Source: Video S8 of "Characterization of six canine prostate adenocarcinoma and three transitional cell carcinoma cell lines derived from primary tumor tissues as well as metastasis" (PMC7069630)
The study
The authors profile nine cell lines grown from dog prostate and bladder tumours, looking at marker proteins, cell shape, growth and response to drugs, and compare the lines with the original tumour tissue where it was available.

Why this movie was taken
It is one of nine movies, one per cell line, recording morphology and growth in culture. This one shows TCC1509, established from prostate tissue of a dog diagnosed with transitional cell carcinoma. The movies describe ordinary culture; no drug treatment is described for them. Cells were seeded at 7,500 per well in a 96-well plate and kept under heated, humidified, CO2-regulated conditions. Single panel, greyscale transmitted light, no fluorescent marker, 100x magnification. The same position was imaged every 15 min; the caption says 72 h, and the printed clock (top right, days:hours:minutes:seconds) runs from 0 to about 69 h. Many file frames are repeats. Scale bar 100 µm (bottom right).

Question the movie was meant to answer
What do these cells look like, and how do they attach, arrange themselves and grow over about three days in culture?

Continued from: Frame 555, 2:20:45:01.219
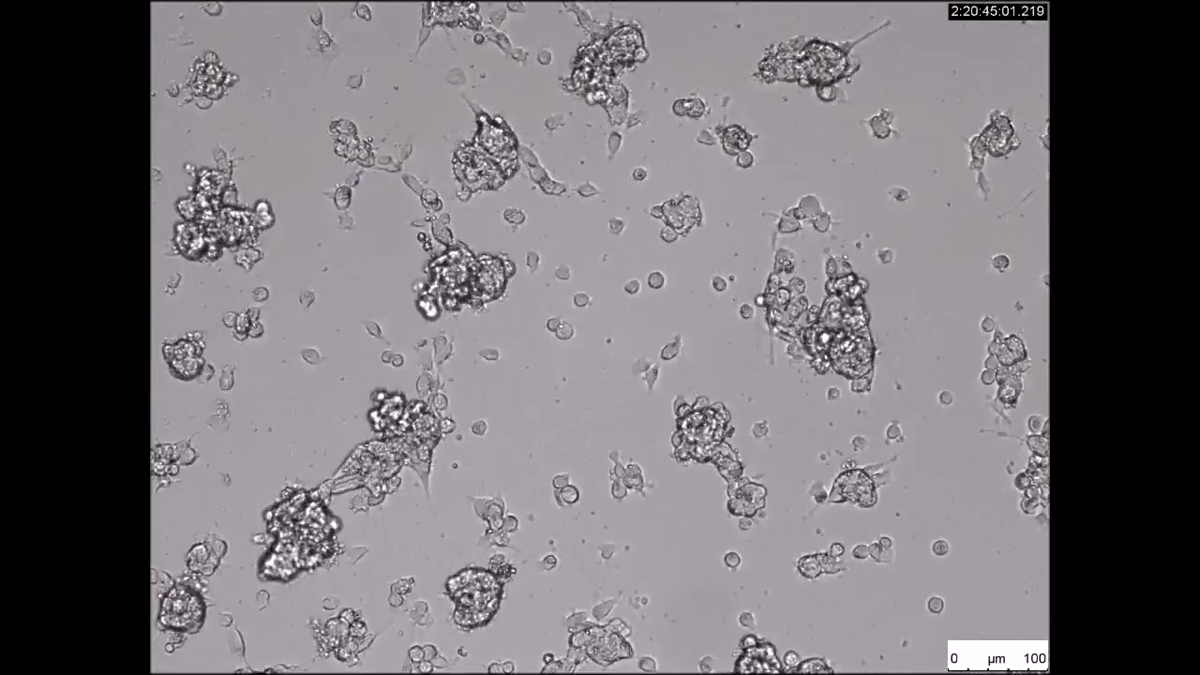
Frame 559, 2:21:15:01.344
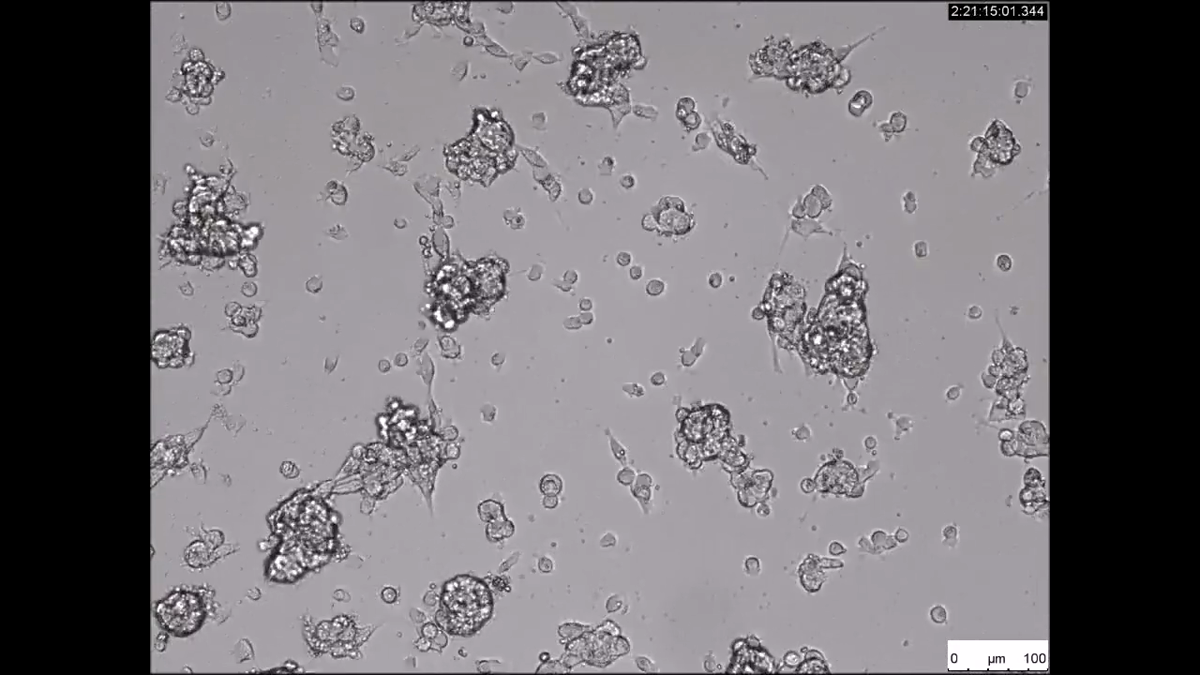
TCC1509 cells continue to grip and contract at different sites, with reshaping possible within 15 minutes. The lower mid-field mound rounds into a smooth spheroid by 2:21:00, while the loose left lobe of the right-hand mound gathers into a tighter cluster. By 2:21:15, a small compact aggregate near the upper right has stretched into a spindle-like body, and the left-edge group extends a long process. Local shifts between actomyosin tension and integrin-supported protrusion could explain these opposing changes.

The parallel strands between the lower-left mound and column persist, supporting strong junctions there, as does the mid-field arm's join. The spindle chain above the mid-left group breaks instead, and the lower-left spindle group parts from its spheroid, so that contact was brief.

Beside the upper-right aggregate, a bright round cell, already round at 2:20:45, becomes a constricted pair at 2:21:15. The nearest free cell was almost 50 µm away at 2:21:00 and is still there, so late cytokinesis fits. A cell detaching from the adjacent mound would look similar, and the recording ends before any daughters separate. Net growth remains unresolved.

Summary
TCC1509 cells behave as motile, loosely spread carcinoma cells whose neighbour adhesion and contractility probably compete with their grip on the substrate. At clock zero, round and spindle cells are mostly single, paired or in short chains. By 8:15 they are markedly denser, partly through divisions that can be followed, with late settling or migration possibly adding. By 17:00 they are gathering into chains and rosettes, and by 1:01:45 cohesive clusters dominate. At 1:18:45 spindle-cell strands join mounds into a branching network. From about 1:23:00 the islands coarsen: groups fuse, arms retract and strands break. By 2:21:15 compact, dense mounds and a smooth spheroid stand among round single cells and wide bare areas. This trend is not one-way, because mounds repeatedly loosen, regrow processes and exchange partners, often within one or two hours. Actomyosin contraction, integrin-based re-spreading, cadherin-type adhesion and crawling would explain this, but none was measured. Other work on this line reports high vimentin expression, high mobility, low adherence and a tendency to form spheroids (PMC8812184), which agrees with what is seen here.

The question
The movie answers this largely for shape and arrangement, less for growth. Round and spindle cells coexist throughout and can interconvert within 15 minutes; strands connect groups at 1:18:45, and compact nodes and mounds dominate from 2:08:15 to 2:21:15, without an epithelial sheet. Attachment is only partly shown, since many cells are already spread at clock zero; later rounding and re-spreading show that grip remains changeable. Growth is shown but not counted. Isolated round cells divide into touching daughters at about 01:00, 01:45, 03:15, 06:15, 07:30 and 09:30, and again at 1:02:15 and 1:19:45. Covered area rises from about 11% to 43% by 1:21:30, then slips to about 38% as mounds compact and thicken, so area stops tracking cell number. One late rounded pair is probably, not certainly, another division.

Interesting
1. The network at 1:18:45 gives way to compact aggregates by 2:21:15. This resembles dewetting, in which cohesion and contraction overcome substrate adhesion; changing medium or matrix could also contribute. In the companion movies the TCC0840 line instead spreads into a nearly confluent flat sheet by 1:10:30, while Adcarc1258 also mixes round and spindle cells and builds mounds but fills more of the substrate. The behaviour therefore depends on the cell line, not only on the culture format. The shift is clear, its cause uncertain. Blebbistatin, cadherin-blocking antibody, matrix coating and medium exchange could separate these explanations.

2. Links differ in durability: the column's links to the mid-left group twice failed after about an hour (2:12:15–2:16:00), while its join to the lower-left mound persisted for many hours. Junction strength or anchorage may decide which survive. Confidence is moderate for the difference, low for mechanism. Live cadherin and actin reporters, traction imaging and laser cutting would test it.

3. Round single cells remain to the end. Isolated cells are fewest around 1:21:30 and more numerous again afterwards, while mounds compact, so some may be shed from groups or newly divided. Others could be weakly adherent or dying, and they can seed new groups, as when singles formed a chain by 2:07:15. Persistence is clear, identity mostly unknown. Nuclear tracking with viability, caspase and phospho-histone H3 labels would distinguish these states.

